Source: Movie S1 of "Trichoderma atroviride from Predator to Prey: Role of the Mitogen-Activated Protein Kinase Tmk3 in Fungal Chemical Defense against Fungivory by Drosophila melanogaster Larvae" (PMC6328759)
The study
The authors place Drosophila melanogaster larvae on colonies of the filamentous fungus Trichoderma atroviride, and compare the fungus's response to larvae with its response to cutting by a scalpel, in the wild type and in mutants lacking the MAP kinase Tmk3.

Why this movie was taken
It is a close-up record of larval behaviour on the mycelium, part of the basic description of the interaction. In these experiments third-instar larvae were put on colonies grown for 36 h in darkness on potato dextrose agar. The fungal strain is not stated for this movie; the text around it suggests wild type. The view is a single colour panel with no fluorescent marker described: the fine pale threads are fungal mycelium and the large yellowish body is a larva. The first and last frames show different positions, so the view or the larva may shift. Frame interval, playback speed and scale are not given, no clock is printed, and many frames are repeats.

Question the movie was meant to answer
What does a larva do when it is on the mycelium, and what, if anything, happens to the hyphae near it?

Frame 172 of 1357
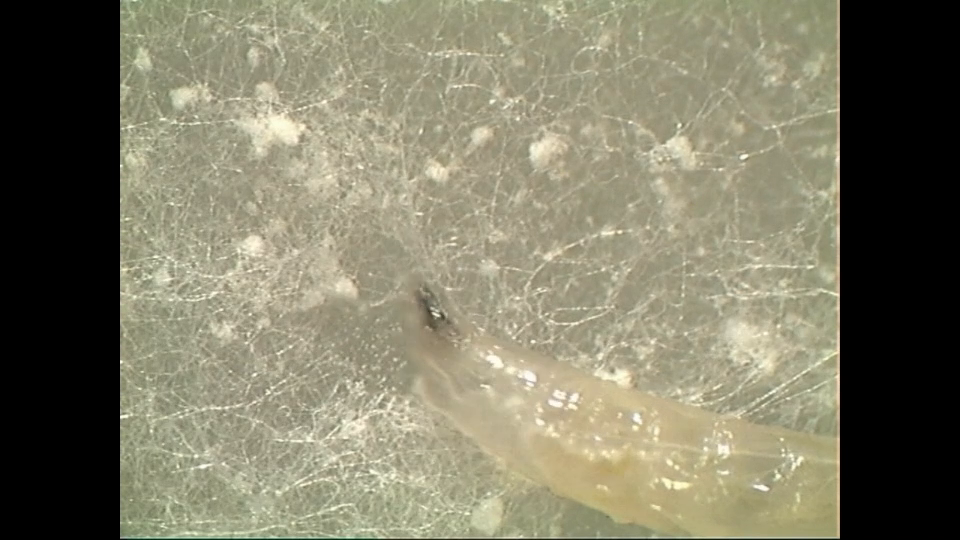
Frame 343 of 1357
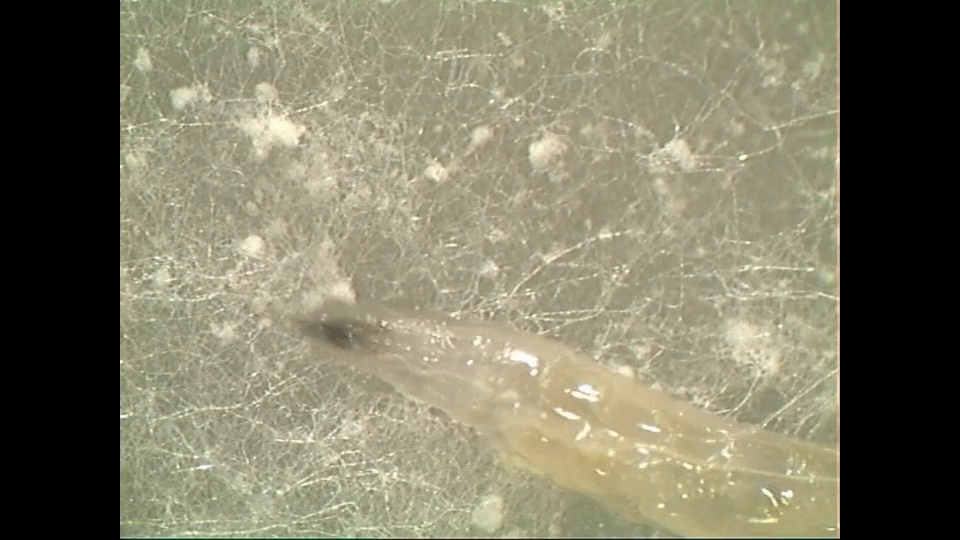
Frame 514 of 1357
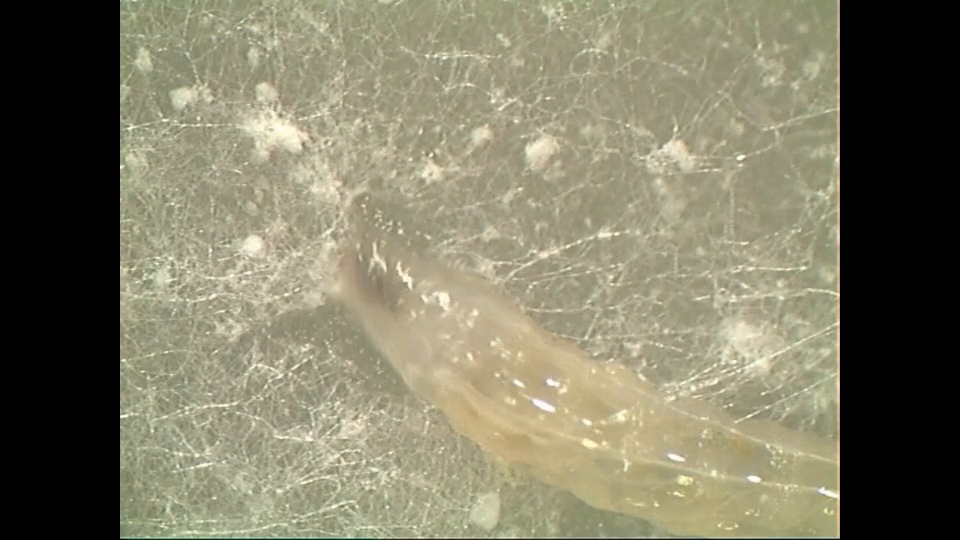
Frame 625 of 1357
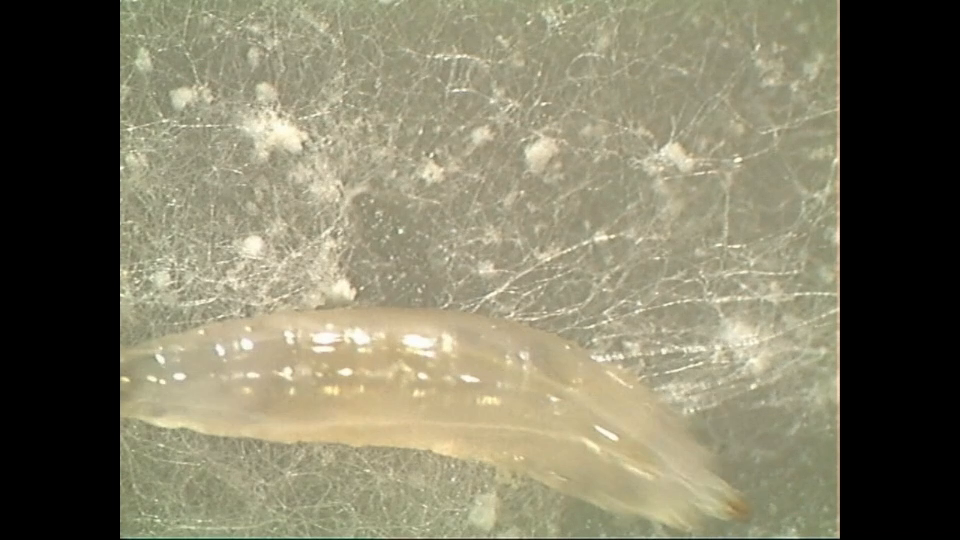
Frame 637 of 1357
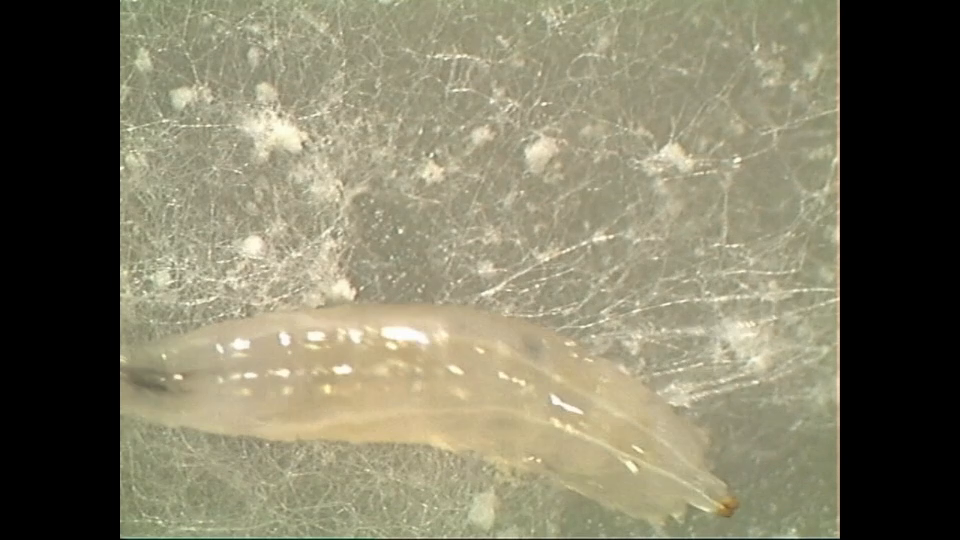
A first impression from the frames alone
Worked ground is left as a smooth film with discrete bright specks, not ragged stubble. Seen: where the head has been, the fine threads are replaced by a dark, smooth surface dotted with separate bright points. These are clear in the first patch by about 194-272 and present more sparsely in the second by 543-637. The specks persist after the head leaves, and few cut stubs are evident at this resolution. Inference: the specks may be saliva droplets, cytoplasm leaked from severed hyphae, hyphal fragments or agar moisture. If they are cytoplasm or saliva, the patch is a chemical deposit as well as a wound, which a dry scalpel cut would not reproduce. Known: extracellular ATP acts as a damage signal in T. atroviride (PMC4240048). Alternative: fluid has flattened intact hyphae and the specks are only glints from it.

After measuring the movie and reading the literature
Grazed fungus leaves bare patches with bright dots
In two patches of one video, where a fruit-fly larva scraped fungus off its jelly, the threads largely vanish and scattered bright dots remain that stay put while undisturbed; the video cannot say whether they are droplets or scraps of fungus, and dots of similar density already exist in untouched fungus.

No test available here can say what the specks are made of: dyed saliva, a cytoplasmic marker, a viability stain and a dry-probe control are all absent, and the paper's other two movies show whole plates. What follows rests on two patches worked by one larva in one scene.

In both patches (2 of 2) the ground left by the head shows separate bright specks, 7-8 per 1000 square pixels and 3-5 pixels across. They are not video noise: left alone, their pattern keeps a correlation of 0.91-0.95 at zero shift, as untouched ground does. Only the second patch has a usable before-image. There, elongated bright texture inside the box falls from 33 to 0 px per 1000 px, but at a more sensitive setting it falls from 125 to 55, so faint lines remain; the first patch shows none at any setting. Threads are strongly reduced, not shown to be wholly gone.

Several measurements go against the first reading. The patch is about as dark as the agar between threads elsewhere, so no film is needed. Specks are not in excess of compact bright points in untouched mycelium, and only the first patch has an unusual share of isolated ones. The second patch is not sparser. Cut stubs seen end-on would look like specks, so 'no stubble' is untestable. A small gap in scene 2 shows no obvious specks.

I had argued that reworking resets the specks, making them a renewable surface deposit. The extra control removes that: other ground the larva merely covered changes as much in 16 of 47 windows, and even never-covered ground in 30 of 437.

The likeliest explanation is ordinary residue: hyphal scraps, stubs or low hyphae, and beads of liquid. Strands beside the larva carry rows of similar beads; T. atroviride exudes droplets in culture; Drosophila grazing on Aspergillus leaves visible fragments. Saliva is possible, since larvae secrete amylase onto agar and one site beside the tail has fewer, fainter specks, but that site's history is unknown. Leaked cytoplasm is possible, but specks do not clearly grow. Colour does not separate liquid from hypha.

The paper uses this movie to show pulling and chewing and itself proposes that saliva alters the fungal response. Figures 1 and 2 and the supplement text do not show or mention the specks. The nearest paper opened is PMC3758311. What is left as new is the appearance of the specks, which is minor.

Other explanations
(1) Larval saliva droplets, 10-12%. For: larvae secrete amylase onto agar, more on harder agar (PMC3742157); ground beside the departing tail has fewer, fainter specks (1.9 per 1000 px2, amplitude 11, against 7 and 17-21). Against: no droplet seen leaving the mouth; whether the head worked that tail ground is unknown and it is a darker corner; the scene 2 gap shows none. (2) Leaked cytoplasm, about 8%. For: its release on damage is called inevitable (PMC4240048). Against: no clear growth of specks; pore sealing limits leakage (PMC6291166). (3) Low or flattened hyphae still in place, with glints, about 8%, raised after a check because faint lines remain in patch 2 at low thresholds. Against: none at any threshold in patch 1; the head visibly gathers and pulls threads. (4) Agar roughness or moisture, or PBS carried on rinsed larvae, about 7%. Reset of the pattern after reworking does not exclude fixed agar features, since covered windows elsewhere also change. (5) Video artefact, <2%: fixed over tens of frames.

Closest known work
Nearest: PMC3758311 (opened, passages): Drosophila larvae grazing Aspergillus, hyphal fragments visible, aerial hyphae nearly eliminated in a mutant; different fungus. Left as new: only the close-up appearance of the specks on T. atroviride, identity unknown. PMC6328759 (source, opened in parts): same movie; pulling, chewing and a saliva hypothesis; no residue described. PMC3742157 (opened, passages): larval amylase deposited on agar; no fungus, no visible droplets. PMC4240048 (opened, passages): cytoplasm release and extracellular ATP in T. atroviride injury; no larva. PMC6291166 (opened, passages): danger signals, pore sealing. PMC7762365 (opened, passages): T. atroviride guttation; no grazing. PMC5519613 (opened, passages): cytoplasm loss after laser cutting in A. niger. PMC548382 (opened, only an abstract passage returned): larval activity assumed to disrupt hyphae.

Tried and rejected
WITHDRAWN after a check: that reworking by the head specifically renews the specks and so rules out agar pits. Patch 1 fell to 0.34, but so did 16 of 47 covered-then-uncovered and 30 of 437 never-covered windows (windows overlap). WITHDRAWN: complete line loss; in patch 2 faint lines persist at thresholds 3-4. Excess of specks: not found. Dark wet film: not found. Growth of specks: none clear; slight fading in one box. Same places as earlier bright points: marginal, and the second patch texture correlated only 0.38 even before being worked. Long-interval blob matching abandoned, as untouched ground scored only 0.24-0.39. Control box 'ctlL' in a check lay mostly in the black border and is disregarded. More even spacing than random (8.7-10.5 against 5.6-6.0 px) not used: smoothing merges close neighbours and edges inflate it.

